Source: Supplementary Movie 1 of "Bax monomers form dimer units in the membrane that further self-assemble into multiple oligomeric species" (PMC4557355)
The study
In a cell-free system, the authors mix purified, fluorescently labelled human Bax (BaxG) with artificial lipid vesicles, use the vesicles to prepare flat membranes on glass, and image single Bax particles to count the molecules in each.

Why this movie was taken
It documents the sample preparation. Large unilamellar vesicles (LUVs, extruded through 200 nm pores; elsewhere in the study phosphatidylcholine:cardiolipin 8:2) were incubated with BaxG, then CaCl2 was added to make a supported lipid bilayer. Red is the label on the vesicle lipid; the dye is not named for this movie (DiD is used for LUVs elsewhere). Bax is not shown in this channel. There are no cells. Single panel, 256 x 256 pixels. The movie starts a few seconds after CaCl2 addition and its stated total duration is 1 min, probably real time; frame interval not stated. The scale bar is only in a supplementary figure; the microscope mode is not stated.

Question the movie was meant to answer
How does the red lipid signal at the glass surface change, in pattern and brightness, over the minute after calcium addition?

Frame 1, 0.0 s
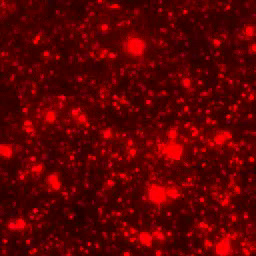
The system is a synthetic stand-in for the mitochondrial outer membrane, where Bax inserts and assembles during apoptosis to release contents such as cytochrome c. Here lipid vesicles already incubated with Bax are being turned into a flat bilayer on glass, so that single Bax particles can be imaged and their molecules counted. If these vesicles contain cardiolipin, as elsewhere in the study, their surfaces are negatively charged and repelled by the glass. Calcium would screen that charge and probably bridge lipid headgroups to the glass and to neighbouring vesicles. In other supported-bilayer preparations, adsorbed vesicles flatten, rupture and merge, and the lipid then spreads as a continuous sheet.

A few seconds after calcium addition, most of the lipid still appears to be in separate vesicles at or near the glass: the lipid label is concentrated in many small spots, with much dimmer areas between them. Each spot is blurred by optics, so it cannot give vesicle size, and one may hold several vesicles. The few much larger, brighter bodies are probably calcium-driven clusters or multilamellar vesicles. The faint signal between spots could be out-of-focus vesicles or early bilayer patches; one frame cannot separate these. Bax is unseen, so its state remains unknown.

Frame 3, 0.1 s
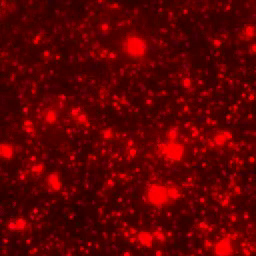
The lipid has not visibly reorganised: no vesicle can be seen rupturing or merging, and no sheet is spreading from one. The useful evidence is how still the vesicles are. Nearly every small spot that can be followed, along with the large bodies, keeps its place and its neighbours. A free vesicle of about 200 nm should diffuse roughly a micrometre in 0.1 s, if that label is close to real time, so most of these vesicles are probably already held on the glass. This narrows the earlier "at or near the glass" to mostly adsorbed, with calcium the likely link between lipid headgroups and glass.

The largest bodies look slightly fuller and some small spots slightly softer, but these differences are no larger than frame-to-frame flicker or compression, so they are not evidence of lipid transfer. Adsorption therefore seems well advanced, while rupture into a bilayer has yet to be seen.

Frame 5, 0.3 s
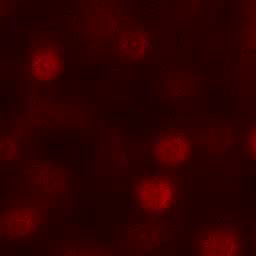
The lipid probably has not been remodelled in this interval; the view of it has changed. The vesicle spots disappear together in one abrupt step, while several of the largest lipid bodies stay in place but turn into broad, dim discs, one with a dark centre. A focal shift explains the blur. The total lipid signal also falls by about half in the same step, which blur alone should not cause, so illumination, exposure or display probably changed too, or there is a cut.

Simultaneous rupture is a poor alternative: adsorbed vesicles spreading into a bilayer should leave their labelled lipid on the glass and brighten the gaps, yet the gaps are darker. Detachment of many vesicles would lower the total signal and is not excluded, but would not explain the blurred large bodies.

One broad body now stands out where only small spots were seen before. It may be a vesicle cluster lying at another height, or one that has just drifted in. Bilayer formation can be judged only once the glass surface is sharp again.

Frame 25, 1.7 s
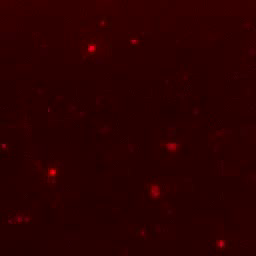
Many of the brighter vesicles came through the blurred moment: once focus returned, the large bodies and part of the small adsorbed spots reappeared in the same arrangement, slightly displaced together. That rules out mass rupture or detachment of all of them. The return is incomplete, however. The lipid signal stays at less than half its first level, far fewer small spots are visible, and about half of the brightest ones cannot be re-identified. A lasting fall in illumination or gain would hide the dim vesicles and explains much of this, but some may have detached or ruptured.

The extra broad body drifted and faded as the glass came into focus, so it was probably moving above the surface. Vesicle clusters still arrive from solution: one appeared over small attached vesicles and has stayed, whereas another was seen only briefly.

By 1.7 s, in a single step, most small spots have almost vanished, the large bodies have dimmed in place, and the gaps are slightly brighter and more even. This resembles the pattern expected if adsorbed vesicles rupture and spread, but everything changed at once, so a reset of exposure or display, or a skipped interval, is more likely. An even glow does not by itself prove a continuous, fluid bilayer.

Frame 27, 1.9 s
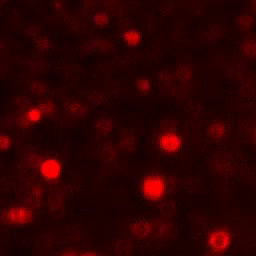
The large lipid bodies have kept their lipid, so their dimming at 1.7 s was not loss into a bilayer. They are back in the same arrangement, slightly displaced together, as broad bright discs, one with a dark centre. That again fits refocusing, but blur alone would lower their peak brightness, so exposure or display probably changed too, or the focus moved up into clusters standing above the glass. Several fainter bodies also reappear as soft discs, so they too survived.

The fate of the small adsorbed vesicles stays open: their dense field is not visible, but blur could hide it. The gaps have darkened again, so the even glow depends on focus or display and is weak evidence for a bilayer.

One compact body seen at 1.7 s had not been there one view earlier and has no bright counterpart now, so it was probably a passing cluster and not an attached one that ruptured. New bodies elsewhere probably drifted in or lie above the glass.

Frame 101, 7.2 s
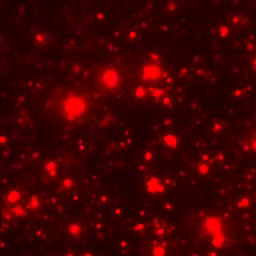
The surface is still collecting lipid, mainly as vesicle clusters landing from solution, and no bilayer is evident yet. With focus restored, a field of small adsorbed vesicles is back and most of those visible at 1.6 s are in place, so their near-disappearance at 1.7 s was not mass rupture, and the even glow then was not a bilayer.

One large cluster is on the surface by 2.2 s. Others then appear abruptly and stay: one at the left by 3.0 s, one that docks against an attached cluster by 4.5 s, the largest over small vesicles by about 5.3 s, and more follow. The field stays nearly still throughout, so these are real arrivals. The docked pairs stay lobed instead of rounding into one body, suggesting adhesion without complete fusion. Calcium probably bridges vesicles to each other as well as to the glass, so clusters grow in solution and on the surface.

The signal between bodies climbs slowly and steadily, by nearly half. Haze from the growing number of clusters could cause this, as could a first thin layer of spread lipid. One elongated patch fades gradually into a faint streak, perhaps by local rupture, bleaching or defocus. The gaps remain much darker than the bodies, which argues against a continuous labelled sheet.

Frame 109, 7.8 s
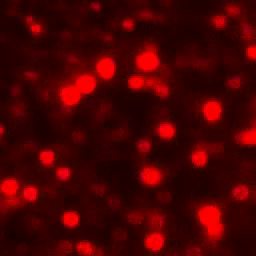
Vesicle clusters are still being captured by lipid already on the glass, and no bilayer can be seen forming. By 7.4 s a large body sits against the largest attached cluster, and by 7.7 s another bright one appears over or just beside a small attached spot. Both remain at 7.8 s, and the first pair stays two-lobed, again suggesting calcium-bridged adhesion without complete fusion. The first appeared just as focus changed, so it may have been hovering above the glass already. The second appeared while its neighbours looked much the same, making a fresh arrival more likely.

The small adsorbed vesicles probably have not ruptured. They fade together as the clusters become broad discs and the whole arrangement shifts as one, as in the earlier focus changes. The dark gaps therefore cannot yet show whether any lipid has spread on the glass.

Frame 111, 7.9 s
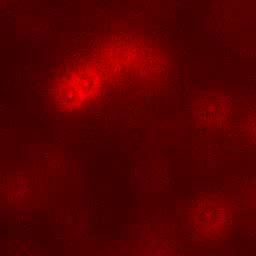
The lipid probably stayed where it was, in vesicles and clusters, while the focus moved far from the glass. Within one frame interval the small bodies disappear together, and the large clusters become wide, dim halos centred close to their previous positions. Mass rupture is unlikely: lipid in a fluid bilayer typically diffuses only about a micrometre in 0.1 s, too slowly for every cluster to empty at once.

The adhering pair still shows two separate centres, each a small spot within a dark ring, which supports docking without complete fusion. These rings are probably diffraction from defocused compact bodies, so neither they nor the earlier dark centres show a vesicle lumen. The glowing arc beside the pair is probably overlapping blur from neighbouring clusters, perhaps with lipid above the glass, rather than a membrane bridge. The gaps are brighter, but out-of-focus haze or changed display would do this, so bilayer formation remains unproven.

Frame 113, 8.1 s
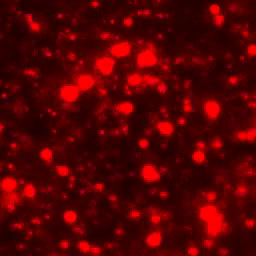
The vesicles and clusters survived the blurred moment, so no mass rupture took place. By 8.0 s, with the glass back in focus, dense small adsorbed vesicles and large clusters are visible again, and the strongest bodies sit where their halos were centred. The gaps are dark again, so their earlier glow was mostly haze or display and not spread lipid.

The glowing arc now resolves into separate compact clusters, which confirms overlapping blur and rules out a continuous membrane bridge. The docked pair is still two-lobed, so adhesion without complete fusion still fits.

Many large bodies now look equally bright, probably because the display is saturated. When blurred, some gave strong halos and others almost none, so they probably differ in lipid content or height. Calcium has gathered lipid on the glass, but a continuous bilayer is still not visible.

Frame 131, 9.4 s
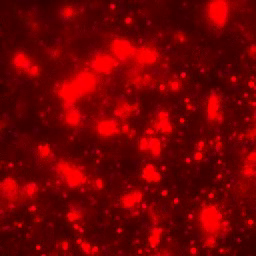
Calcium-driven aggregation still dominates, with clusters arriving from solution faster than attached lipid visibly spreads. By 8.3 s several bodies have appeared, one beside an attached cluster to form an elongated mass. Because they came in one step as the small vesicles sharpened, a skipped interval or refocusing may have contributed. Later arrivals are staggered and persist: a large cluster by 8.5 s, another over small vesicles by 8.9 s, and one next to the docked pair by 9.4 s.

That pair has lost its visible notch, which weakens the evidence for adhesion without fusion; partial merging, added lipid, or blur and saturation could each hide the boundary.

Many small vesicles remain sharp while large clusters look hazy, so the clusters probably extend above the glass. One compact body loosens into a dim, irregular patch by 8.9 s, perhaps through rupture or rearrangement, or by shifting out of focus. The gaps brighten across the whole field within 1.3 s, by roughly 30–40% far from any large cluster and by nearly half beside them. Haze explains the excess near clusters; the field-wide part could be lipid gathering above the glass, a change in illumination or gain, or the first thin spread lipid. A continuous bilayer remains unproven.

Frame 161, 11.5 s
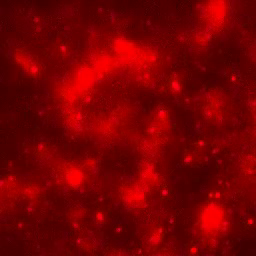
The large clusters are probably starting to give up lipid to their surroundings, the first fair evidence in this movie for spreading. Clusters loosen at different times: the central lobed cluster dissolves into a diffuse patch by 10.8 s, a triangular neighbour holds its shape until about then, and the large body toward the lower right stays compact. The signal just around the clusters rises as their cores dim, and the gaps keep brightening, so lipid seems to be redistributed; bleaching alone would not brighten the surroundings.

The small adsorbed vesicles are weaker evidence. Many fade over about 2 s, mostly the dimmer ones, but fine detail declines smoothly over the whole field, as slow focus drift would also produce. Hazy lipid standing above the glass could likewise make clusters look loose. Dark gaps remain, so any sheet is not yet continuous.

Arrivals continue: one small body appears by 9.7 s and fades by 11.5 s, perhaps by rupturing. If Bax is embedded in these vesicles, rupture would carry it into the flat membrane.

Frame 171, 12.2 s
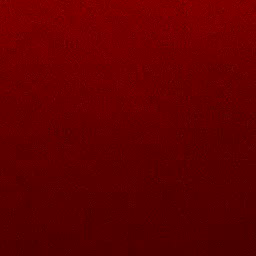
The even glow at 12.2 s resembles a finished bilayer, but this lipid probably did not form one in a single step. At 12.1 s the glass still carried dense small vesicles, large clusters and dark gaps, and under 0.2 s is too short for lipid diffusion to empty them all and fill the field. A large focus shift, an exposure or display change, or a skipped interval is more likely. The smooth brightness gradient could be uneven illumination. If the vesicles return, this was focus; lasting uniformity would favour a bilayer.

Just before it, many small vesicles were sharp again, so much of their fading by 11.5 s was focus drift. Most large clusters did not recover with them: they stayed diffuse and well below their brightness at 9.4 s, while the lower-right cluster kept its signal and the gaps stayed brighter than then. A uniform loss of focus or bleaching should not be so selective, so real loosening of these clusters is probable, although lipid standing above the glass would also look hazy. A streak seen briefly at 11.8 s was probably a body moving past, as nothing like it remained.

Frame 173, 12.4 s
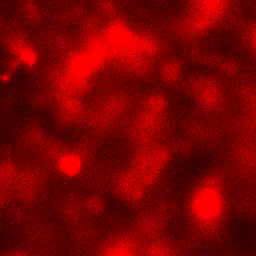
The uniform glow was not a finished bilayer: within about 0.2 s the lipid is again in separate bodies with dark gaps between them, far too fast for a continuous sheet to break up and re-gather into clusters. The 12.2 s frame therefore most likely reflects a large focus shift, though an exposure change or a cut is possible.

Lipid aggregates now dominate the view. A few compact bodies, including one toward the lower right where a compact body persisted earlier, have fairly defined edges, while long, curved masses nearby are hazy, so lipid probably lies at several heights. Calcium bridging could link clusters into such chains, but overlapping blur, which explained the earlier arc, could also make them look continuous.

The dense small vesicles have not visibly returned. They may have ruptured, but focus above the glass would hide them too, so their fate remains open until the glass is sharp.

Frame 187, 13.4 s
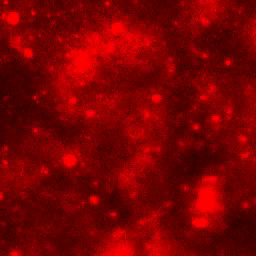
Many adsorbed vesicles are still intact: sharp small spots are back by 12.5 s, and by 12.7 s most of the brighter ones and about half of all those seen at 12.1 s can be matched in place, so focus had hidden them. The even glow that returns at 13.2 s gives way to the same arrangement by 13.4 s, so it again fits a focus excursion better than a bilayer.

The long, curved lipid masses stay hazy even while neighbouring vesicles are sharp, so they are probably aggregates reaching above the glass or loosely spread patches on it. They grow fainter and less defined by 13.4 s while the large lower-right cluster stays bright, which favours slow spreading, but the small spots also broaden, so focus differs.

Clusters still move freely in solution: one shifts between 12.5 and 12.7 s and is gone by 12.9 s. Near the upper-left corner a body is in place by 13.1 s, before the blur, and remains. Another compact body beside the large lower-right cluster is seen only at 13.4 s, so it may be docked or just passing. Dark gaps remain, so a continuous sheet has not formed.

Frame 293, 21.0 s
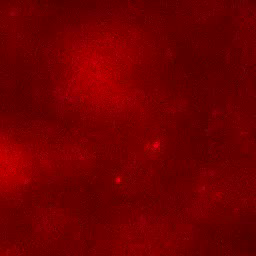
The lipid is now probably rupturing and spreading into a bilayer, and the case is much stronger than at 11.5 s. Large clusters lose their lipid gradually and at different times. The lower-right cluster loosens steadily from about 14 s, while small vesicles near it are still sharp. A large cluster that lands at the left edge at about 14.4 s keeps a bright core until about 18 s and then fades, while the zone around it goes on brightening until about 18.7 s. Another lands near the centre of the upper field at 15.3 s, is two-lobed by 16.0 s, and from about 17 s flattens into a smooth patch: by 21.0 s its core has lost about a third of its signal while its outskirts have hardly changed. Outward diffusion of labelled lipid through a connected, fluid membrane would do this.

The darkest gaps brighten by about a third and peak near 18.7 s, so the field becomes much more even; bleaching cannot explain that, though haze could contribute. Fine detail over the whole field drops between 15.4 and 17 s, so fading of the small vesicles may be partly focus. Two sharp spots at 21.0 s are recent arrivals. Residual patches show that mixing is incomplete, and the sheet's continuity is unproven.

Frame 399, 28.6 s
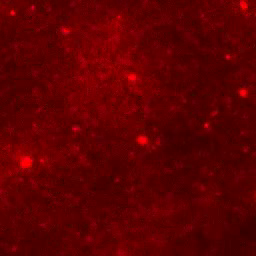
Much of the lipid from the large clusters probably has spread or dispersed, but some small vesicles remain unruptured on the glass. The small spots vanish by about 23.5 s, then many are sharp again by 26 s, and most of the brightest lie where they were at 15.4 s, so focus drift hid them. They are nonetheless clearly fewer than at 15.4 s, so many others have probably ruptured or left.

The large clusters behave differently. Even with small vesicles sharp again, the two-lobed cluster's place holds only a broad, fading glow, and the left-edge patch stays diffuse until a compact body appears there at 28.6 s, probably a new arrival. Lateral diffusion in a fluid membrane fits. The signal between spots, which had been rising, is now falling everywhere, so bleaching probably contributes; lipid drifting away above the glass could too.

New bodies keep reaching the surface. Two stay: one near the right edge from about 26.8 s, and a vesicle that lands abruptly near the centre of the field at 28.5 s. Others are gone within about a second, by detachment or passing through focus. The fine, uneven texture could be bilayer patches with small vesicles on or among them; it does not demonstrate a continuous sheet.

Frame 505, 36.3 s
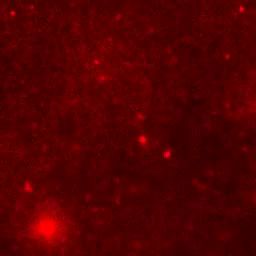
Individual bodies on the surface now empty into the membrane around them, with a better control for focus: small spots near the upper edges and a central vesicle stay sharp in place. The right-edge body is the clearest case. It holds until 30.9 s, loses about three quarters of its core signal by 31.5 s, and leaves a faint glow in its place that widens over the next two seconds. Rupture with lipid spreading sideways through a connected, fluid membrane fits; detachment would not leave such a glow.

A very large cluster lands near the lower left at about 34.0 s. Its light grows until about 35.8 s, probably as it settles or gathers more lipid, and by 36.3 s its core starts to shrink while the glow farther out is brighter than just after landing. This also fits outward spreading, though haze from a tall aggregate remains possible.

Many other arrivals only visit. The left-edge body is gone by 29.1 s, and a two-lobed cluster lower down is gone by 31.2 s; neither leaves an obvious glow, so detachment or passage through focus fits better.

The older two-lobed cluster's glow keeps fading into its surroundings, consistent with lateral mixing plus some bleaching. A darker region and the surviving spots show that the surface is not yet uniform.

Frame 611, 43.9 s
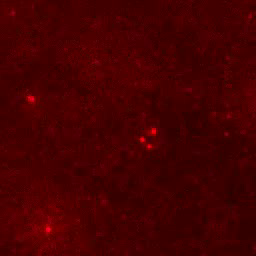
The large lower-left cluster is probably emptying most of its lipid into a connected, fluid membrane. Its core shrinks while the glow at a distance is strongest at about 36–38 s; that glow then weakens over several seconds, leaving a small compact spot in a faint halo. The cluster and its halo lose more than half their signal by 43.9 s, against roughly a quarter for a central vesicle that stays sharp through 40.1 s and about a tenth for the background. Neither focus nor bleaching shared by all the lipid explains that difference. The leftover may be an unruptured vesicle or trapped multilayer. Lipid leaving into solution remains possible.

Another big cluster behaves differently: it shows nearby at 41.3–41.4 s and is gone at 41.6 s without a lasting glow, so it probably passed by. Smaller bodies seen near there later cannot be assumed to be the same one. The smoothness at 41–42.5 s is partly defocus, since fine texture and a faint upper-left spot return.

Two new bodies lie beside the central vesicle at 43.9 s. One has been there since about 43.3 s and so has probably attached; the other is new in this view. The background is more even, but a darker region persists and continuity is unproven.

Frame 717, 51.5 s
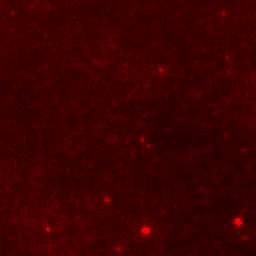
The glass now appears largely covered by spread lipid, and most new clusters visit without adding to it. Fixed spots, including a central pair and the lower-left remnant, stay sharp in place throughout, so focus is steady. Bright bodies keep appearing at different places, and most are seen in only one view, about 0.15 s, without leaving a glow, unlike the slow emptying at 36–44 s. Passing by or brief contact therefore fits better than rupture, although small visitors could fuse and dilute unseen. Early clusters stuck readily; a bilayer now probably hides the glass and leaves fewer attachment sites. A few still attach: a small vesicle stays beside the lower-left remnant from 47.8 s to about 50.4 s, and a cluster near the bottom lands at about 49.8 s and remains.

The lower-left halo fades into its surroundings, consistent with lateral mixing. The central pair dims much more than the background: its newer member loses about two thirds of its signal between 44 and 52 s, against little more than a tenth for the sheet. Bleaching alone should affect both alike unless the sheet is resupplied from outside the field, so these vesicles may also be leaking lipid into the sheet. The lipid signal is nearly even, but continuity and fluidity remain untested.

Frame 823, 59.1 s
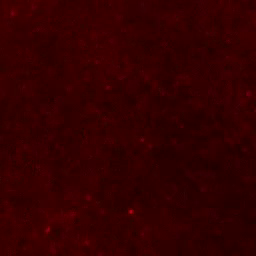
The glass is now mostly covered by thinly spread lipid, probably a supported bilayer, and an attached cluster still empties into it. The bottom cluster holds its signal through 55.3 s and then fades over about a second, its core falling by more than four fifths by 56.4 s, while a faint ring of signal rises around it before fading as well. Its fixed neighbours keep their places, so focus cannot explain this. Gradual loss with a brief halo fits rupture and spreading better than detachment, which should remove the cluster in one step.

Other bright bodies near the central pair, such as those at 56.7 and 57.8 s, are seen at slightly different places and not in between, so they are probably separate visitors that leave no glow. Small vesicles can still attach: one near the bottom is in place from about 57.0 s, and a fainter one above the pair persists from 57.8 to 59.1 s.

Over the minute, crowded bright bodies and dark gaps have given way to a dim, nearly even signal with few spots. Dimming of the background probably includes bleaching; the central pair fades faster than the background, so slow lipid loss may add to it there. Photobleaching recovery could test fluidity and continuity; Bax's state remains unknown here.

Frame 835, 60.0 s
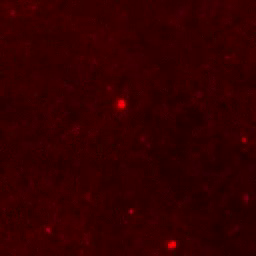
The bilayer-like surface still takes up little visible lipid, while vesicles and clusters move freely above it. Several bright bodies last for only a single view, about 0.15 s. That suits diffusion past the surface or brief contact, and none leaves a visible spreading glow. The lower-left remnant, the central pair and the small vesicle near the bottom stay in place throughout, so focus is steady and that vesicle seems firmly attached.

Above the central pair, a body shows at 59.3 s, is missing at 59.4 s, and one appears close by at 59.6, 59.9 and 60.0 s, but not at 59.7 s. It could be one loosely tethered cluster moving in and out of focus, or several visitors.

The bright bodies at 60.0 s are therefore not evidence of new attachment. The dim, nearly even lipid background persists, consistent with a supported bilayer, though its continuity and fluidity remain untested.

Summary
This cell-free system turns Bax-treated vesicles into a flat membrane on glass. Calcium probably bridges lipid headgroups, promoting adsorption, clustering and, as in other supported-bilayer preparations, rupture and spreading.

At 0.0 s the lipid is in crowded small vesicles and larger clusters. From 2 to 9 s clusters land from solution and stay. Abrupt even glows, such as at 12.2 and 13.2 s, were probably focus or display changes, because vesicles returned. The arrangement also moved a little in the same direction at most of these moments, then stayed fixed after about 16 s. Once this is allowed for, many of the larger bodies can be followed, and the arrivals between 2 and 7 s took place in a nearly still field.

From about 9.5 s clusters loosen while others stay compact, and the gaps fill until about 18–19 s. Against fixed spots, single bodies then empty into their surroundings: one at the right edge at 31 s, a very large one at 36–44 s, and one near the bottom at 55–56 s. Most late clusters only visit. The surface ends dim and nearly even, probably a supported bilayer. Bax was never visible.

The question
The movie answers this partly. The pattern change is clear: lipid label goes from crowded bright spots with dark gaps, through diffuse patches among spots, to a textured glow and finally a dim, nearly even background with few spots. After an unexplained halving at 0.3 s, brightness between spots rises about threefold from 1 s to a peak at about 15–19 s; it is already falling at 28.6 s and drops by more than half from the peak by 60 s. Arriving lipid, haze and spreading can all contribute to the rise; bleaching, lateral mixing and less haze could explain the fall. Focus changes and unknown display scaling limit intensity measurement. Bilayer continuity and fluidity are not shown.

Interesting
A few small spots persist for tens of seconds: a vesicle that lands at 28.5 s stays to the end. They may be unruptured vesicles or trapped multilayers, and any Bax they hold could distort particle counts. Persistence is clear; identity is uncertain. The central pair fades much faster than the sheet, so it may be losing lipid as well as bleaching. Imaging lipid and Bax together, with a soluble dye inside the vesicles, would test this.

Attached bodies differ in how they empty: within about a second for two of them, but over about 8 s for the largest, which leaves a compact remnant. Large clusters may drain through few fusion sites. I am moderately confident that lipid enters a connected membrane, because surrounding glow rises as cores fall; some could leave into solution. TIRF with sparse labelled clusters added to an unlabelled bilayer would show whether label spreads; photobleaching recovery would test fluidity. A lipid dye in a mitochondria-like supported bilayer on mica diffuses at about 2–3 µm²/s [PMC4704007], a useful benchmark.

Late clusters mostly visit, and long stays become rarer after about 30 s. A bilayer may hide the glass and limit attachment, but calcium could also change aggregation in solution. Confidence in the change is moderate, in the cause low. Adding differently labelled vesicles at set times, to bare and covered glass at matched calcium, would separate these.

